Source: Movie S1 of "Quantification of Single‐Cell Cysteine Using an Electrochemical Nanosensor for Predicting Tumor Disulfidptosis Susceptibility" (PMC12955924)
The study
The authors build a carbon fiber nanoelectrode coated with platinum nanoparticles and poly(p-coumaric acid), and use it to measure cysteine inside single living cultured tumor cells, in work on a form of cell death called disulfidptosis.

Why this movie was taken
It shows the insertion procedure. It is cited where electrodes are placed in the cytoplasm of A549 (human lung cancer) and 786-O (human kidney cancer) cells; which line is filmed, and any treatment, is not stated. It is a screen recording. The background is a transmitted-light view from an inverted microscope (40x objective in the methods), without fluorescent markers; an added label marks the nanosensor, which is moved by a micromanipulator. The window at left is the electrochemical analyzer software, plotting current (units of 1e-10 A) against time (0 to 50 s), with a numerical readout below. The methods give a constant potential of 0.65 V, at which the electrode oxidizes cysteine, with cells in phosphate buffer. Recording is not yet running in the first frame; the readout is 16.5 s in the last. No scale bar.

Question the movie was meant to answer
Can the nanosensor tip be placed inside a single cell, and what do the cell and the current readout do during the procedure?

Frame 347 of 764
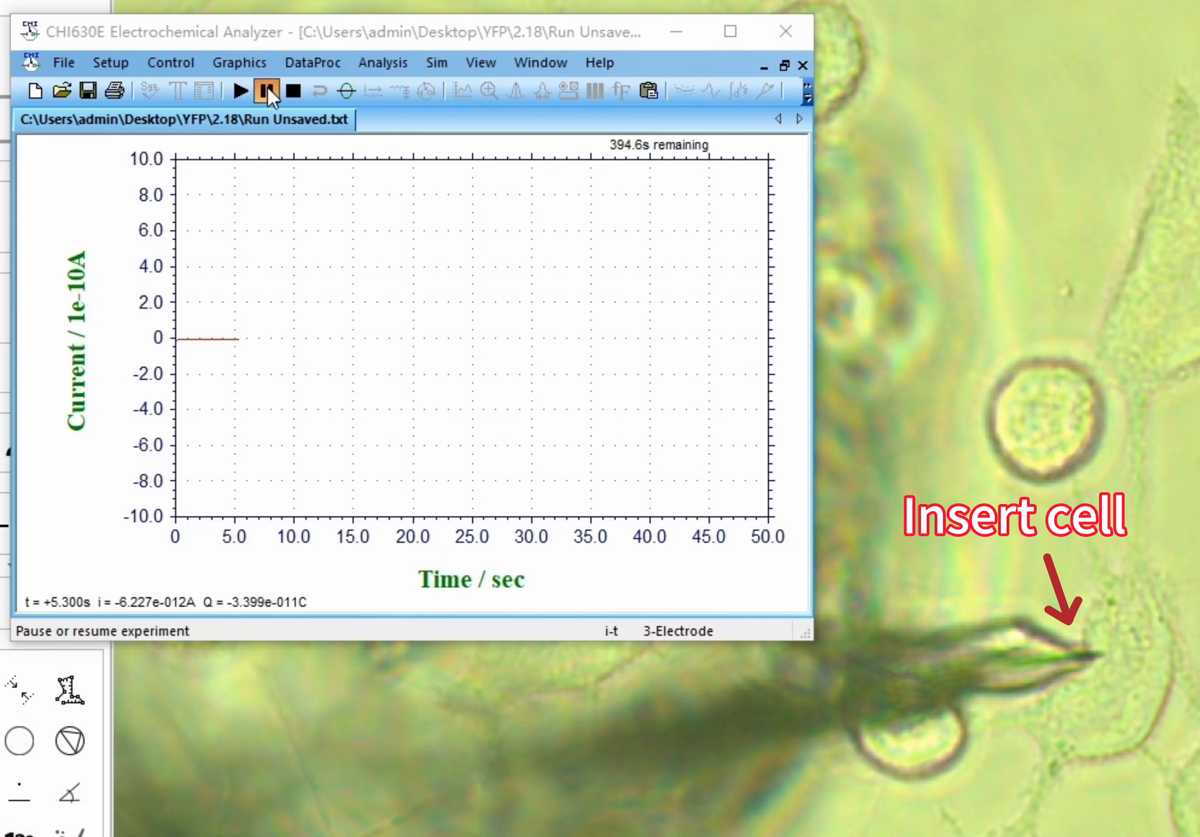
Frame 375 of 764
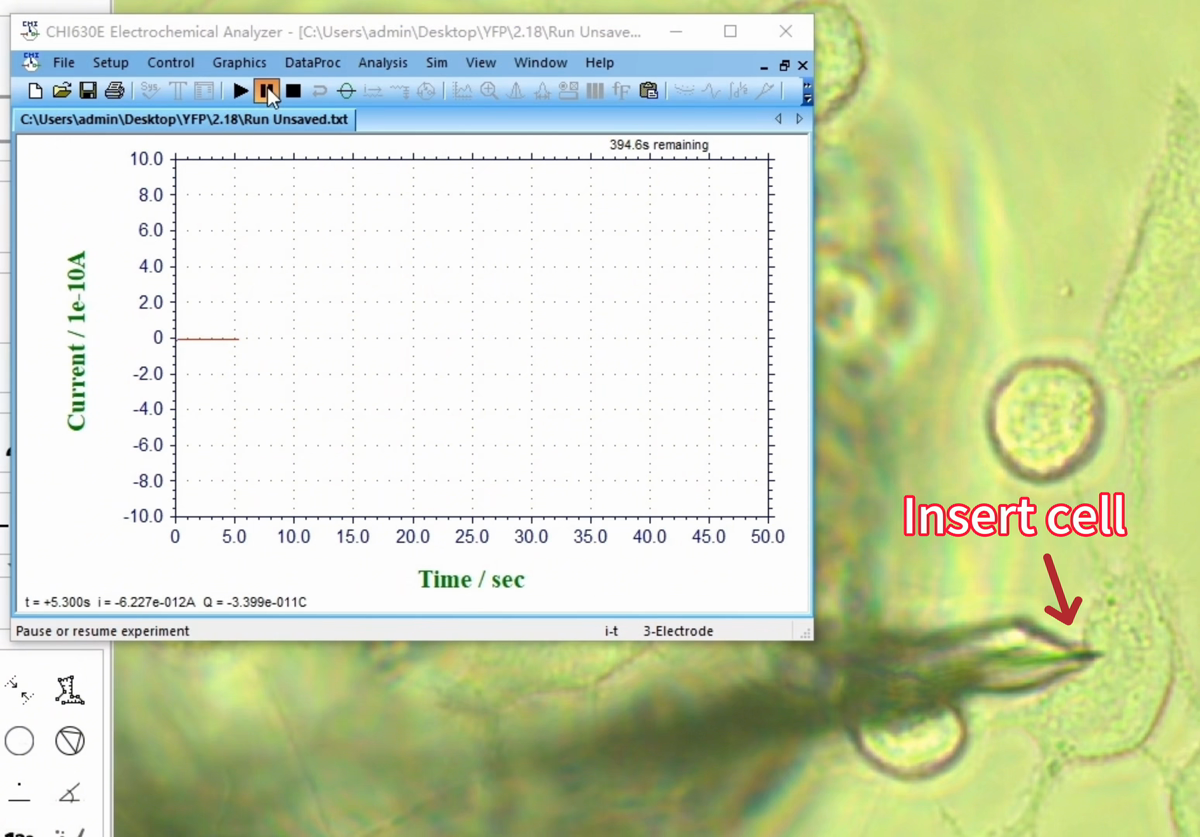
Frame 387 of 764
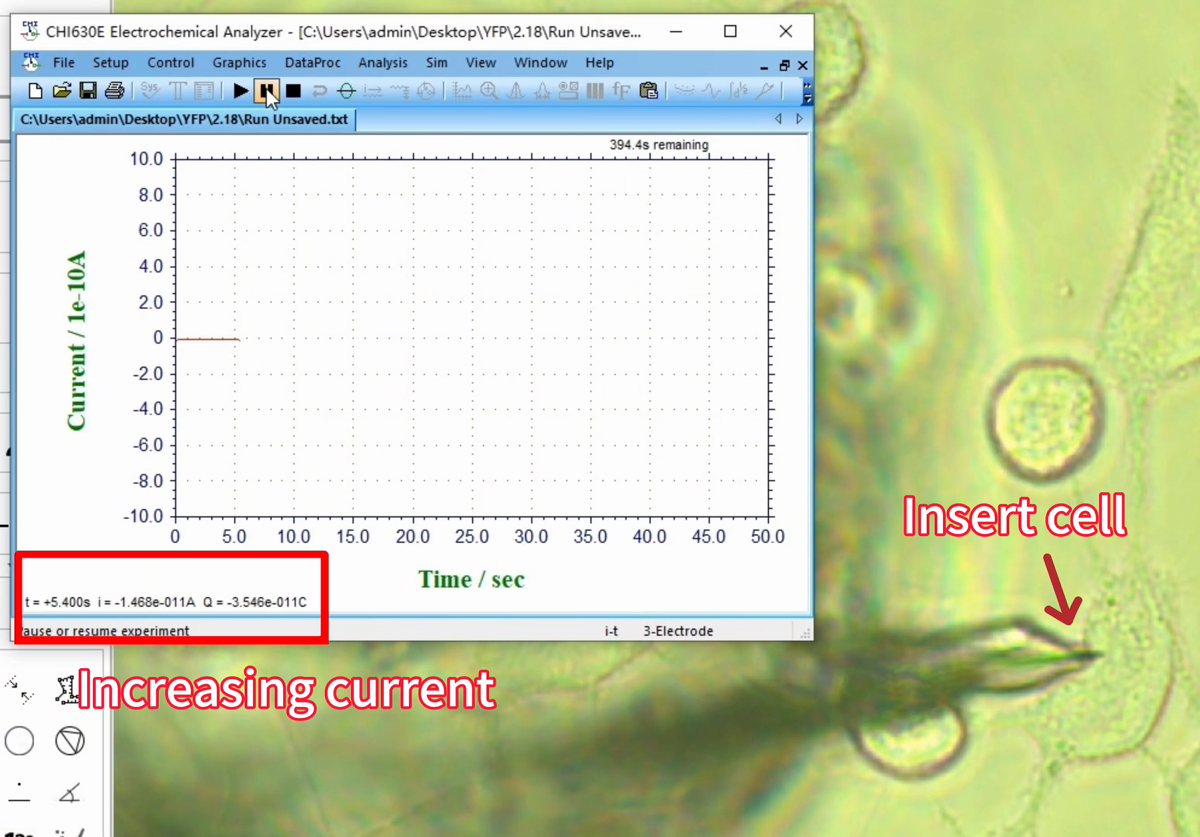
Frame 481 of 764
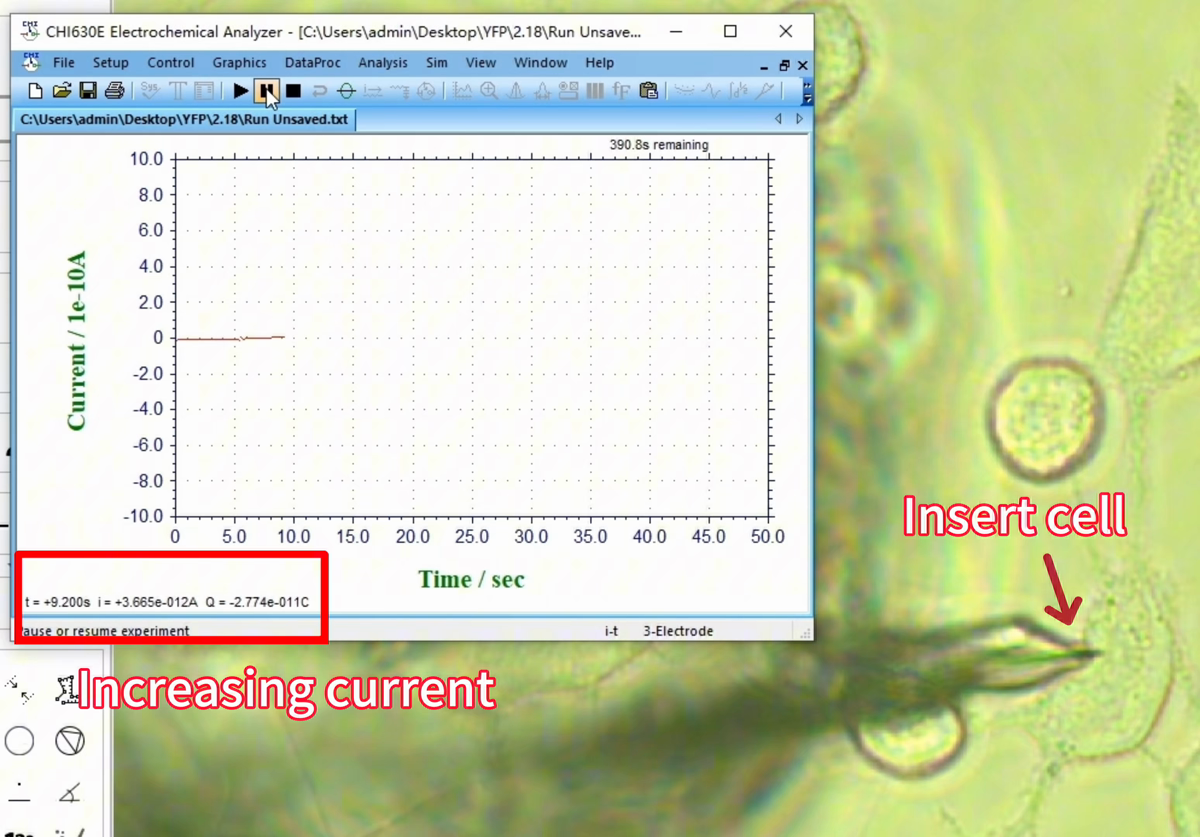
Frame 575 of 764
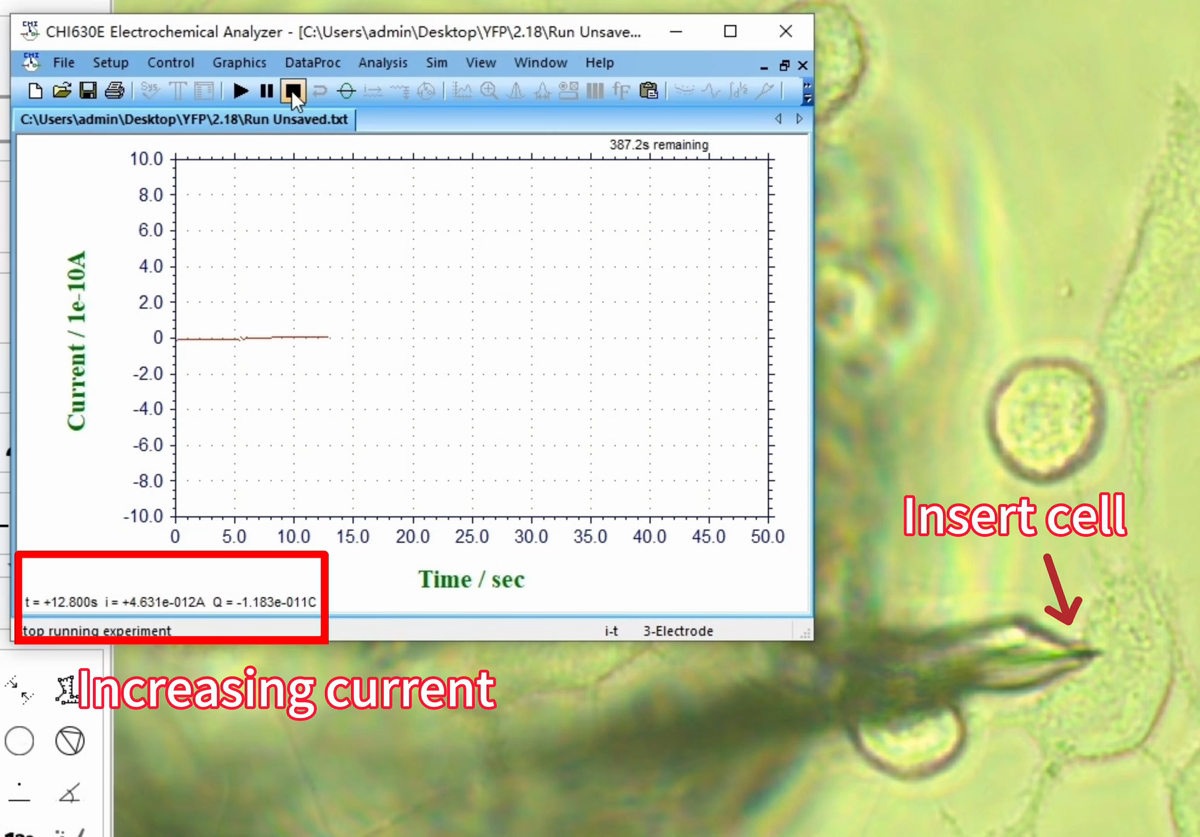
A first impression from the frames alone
The current climbs over several seconds, starting long after the tip has stopped, so the rise may follow the restart rather than entry. Seen: the tip finishes its advance by frame 251 and recording restarts near frame 386. At the recording's pace of about 26 frames per second, and if the video is not cut, that is about 5 s later. The current then rises from +1.4 pA at 6.3 s to +2.8 at 7.9 s, +4.1 at 9.6 s and +4.6 at 11.3 s. At the first start, outside the cell, most of the initial change was over within about 1 s. Established knowledge: small thiols cross micrometres in well under a second. Inference: arrival by diffusion should have been complete before the restart. A climb this slow suggests a changing membrane seal, thiol release or resupply by the cell, conditioning of the platinum in cytosol, or slow recovery of the electronics. The slower relaxation inside the outline than outside is the part that could be biological.

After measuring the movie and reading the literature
Sensor current drifts up after recording is resumed
In this one recording, two thirds of the current change is present within a second of resuming a paused recording; the rest rises for six seconds and falls again while the sensor tip drifts by under two pixels and returns, and the cause is untested.

No control in this paper can settle the cause: there is no pause-and-resume in buffer, no unpaused entry and no withdrawal record, and there is one movie of one cell. What follows separates what is seen from what is inferred.

A platinum-coated carbon fibre is pushed into a cultured tumour cell and its current is read as cysteine oxidation. Outside the cell the current settles quickly (tau 0.23 s) and holds at -6.24 +/- 0.11 pA. The operator pauses at 5.3 s. The whole advance, about 43 pixels, happens in the pause (frames 237-251), and recording resumes at frame 385. The movie therefore has no current record of entry.

On resuming there is a 0.8 s disturbance of both signs. By 6.1 s two thirds of the eventual rise (7.4 of 11.1 pA) is present. The first reader's climb is the remaining third: tau 3.4 s, peak 4.83 pA at 12.4 s, then a fall to 3.5 pA. It is a hump, not an approach to a plateau.

Diffusion is too fast for the slow part (established knowledge). A fixed restart response fits poorly, since the first start was fast and the later current reverses. During the climb the tip drifts about 1.6 pixels and back. The rate of current change follows the rate of tip drift (r = -0.87, matched by 0.1% of surrogates), but the level correlation does not pass (30%), a neighbouring cell touching the shank also correlates, and the current stays up after the tip is back.

In the paper's figures roughly 11-13 of 34 traces climb clearly after the step and the majority do not, by eye. This speaks against both a universal instrument effect and a general property of these cells. Some traces drift by more than 10 pA before the step. Calibration in buffer gives square steps. The passages read do not discuss the climb or mention a pause. The nearest known result, a platinised nanoelectrode in HEK293 and LNCaP cells, already describes a quick rise and slow equilibration.

I put changing tip contact at 40%, electrode drift at 32%, cell-driven thiol supply at 13%; the first two cannot be separated here. The slow phase is ordinary and already plotted. What remains useful is narrow: in this movie entry fell in an unrecorded gap, so the current cannot be timed against it.

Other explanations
1. Electrode or background drift after move and restart, about 32%. FOR: plotted traces drift by about 13-15 pA before the step in some A549 panels (Fig. 3d control, Fig. 7d BAY-876; by eye), presumably outside the cell. AGAINST: this electrode held to 0.11 pA for 3 s before the pause; in the buffer calibration (Fig. 2f) current steps look square and then flat or slightly falling, though the 50 s scale resolves only a climb of several seconds.

2. Cell-driven thiol release or resupply, then depletion, about 13%. FOR: rise then fall; about 11-13 of 34 plotted cells climb. AGAINST: most do not; climbing and non-climbing traces occur in both lines and in SLC7A11-knockout cells; no target-cell brightness change.

3. Fixed restart response of the electronics as the cause of the whole climb, about 7%. FOR: a clear disturbance at the restart. AGAINST: it ends by 6.1 s; the first start settled with tau 0.23 s against 3.4 s; a fixed response would not reverse, nor be missing in most plotted traces. It remains likely for the 0.8 s disturbance (or a click or knock; no image shift above 0.2 px at frames 383-401).

4. Other, including platinum surface change in cytosol, about 8%.

Late arrival by diffusion is excluded by established knowledge: small thiols cross micrometres in tens of milliseconds.

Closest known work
Nearest: PMC5945642 (opened). Platinised nanoelectrode at +800 mV in HEK293 and LNCaP cells: 'anodic current quickly increased followed by relatively slow equilibration, and then a rapid return to the baseline after retraction'. Same: fast then slow phase on platinum at an oxidising potential in a cell. Differs: ROS target, penetration and retraction marked on the trace, no pause described; the direction and cause of the slow phase are not given in the text I read.

PMC12955924 (source, opened): same sensor, same shapes plotted, not discussed.

PMC9494721 (opened): platinum nanopipette in MCF-7 and zebrafish embryo cells; band-pass filtered bursts at penetration, no slow phase reported. 

PMC11577004 and PMC13312331 were seen in searches and not opened.

LEFT AS NEW: only that in this movie entry falls inside an unrecorded gap, and the tentative link between tip drift and current in one recording.

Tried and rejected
Misread digits: rejected, Q agrees with i.
Fixed restart transient explaining the whole climb: unlikely (tau 0.23 s against 3.4 s, later fall, absent in most plotted traces).
Slow sensor response to cysteine: not supported by the square steps in Fig. 2f, coarse time scale.
Tip drift as proven cause: not accepted. Rate correlation passes (r -0.87, 0.1%), level fails (30%), a neighbouring cell also correlates, and current does not return with the tip. My first submission preferred electrode drift; the added rate test moved contact slightly ahead. The two are not separable with this movie.
Other correlations, all reported: tip dx level -0.90 (5%), rate -0.56 (3%); shank dx, round cell and far-right field rates not significant (22% or more), so the whole image does not move with the current.
Sudden movement at restart: none above 0.2 px.
Visible change of the target cell: none in brightness or texture.
Movie trace being Fig. 3g -Glc itself: not matched (step/peak about 0.78 by eye against 0.67).

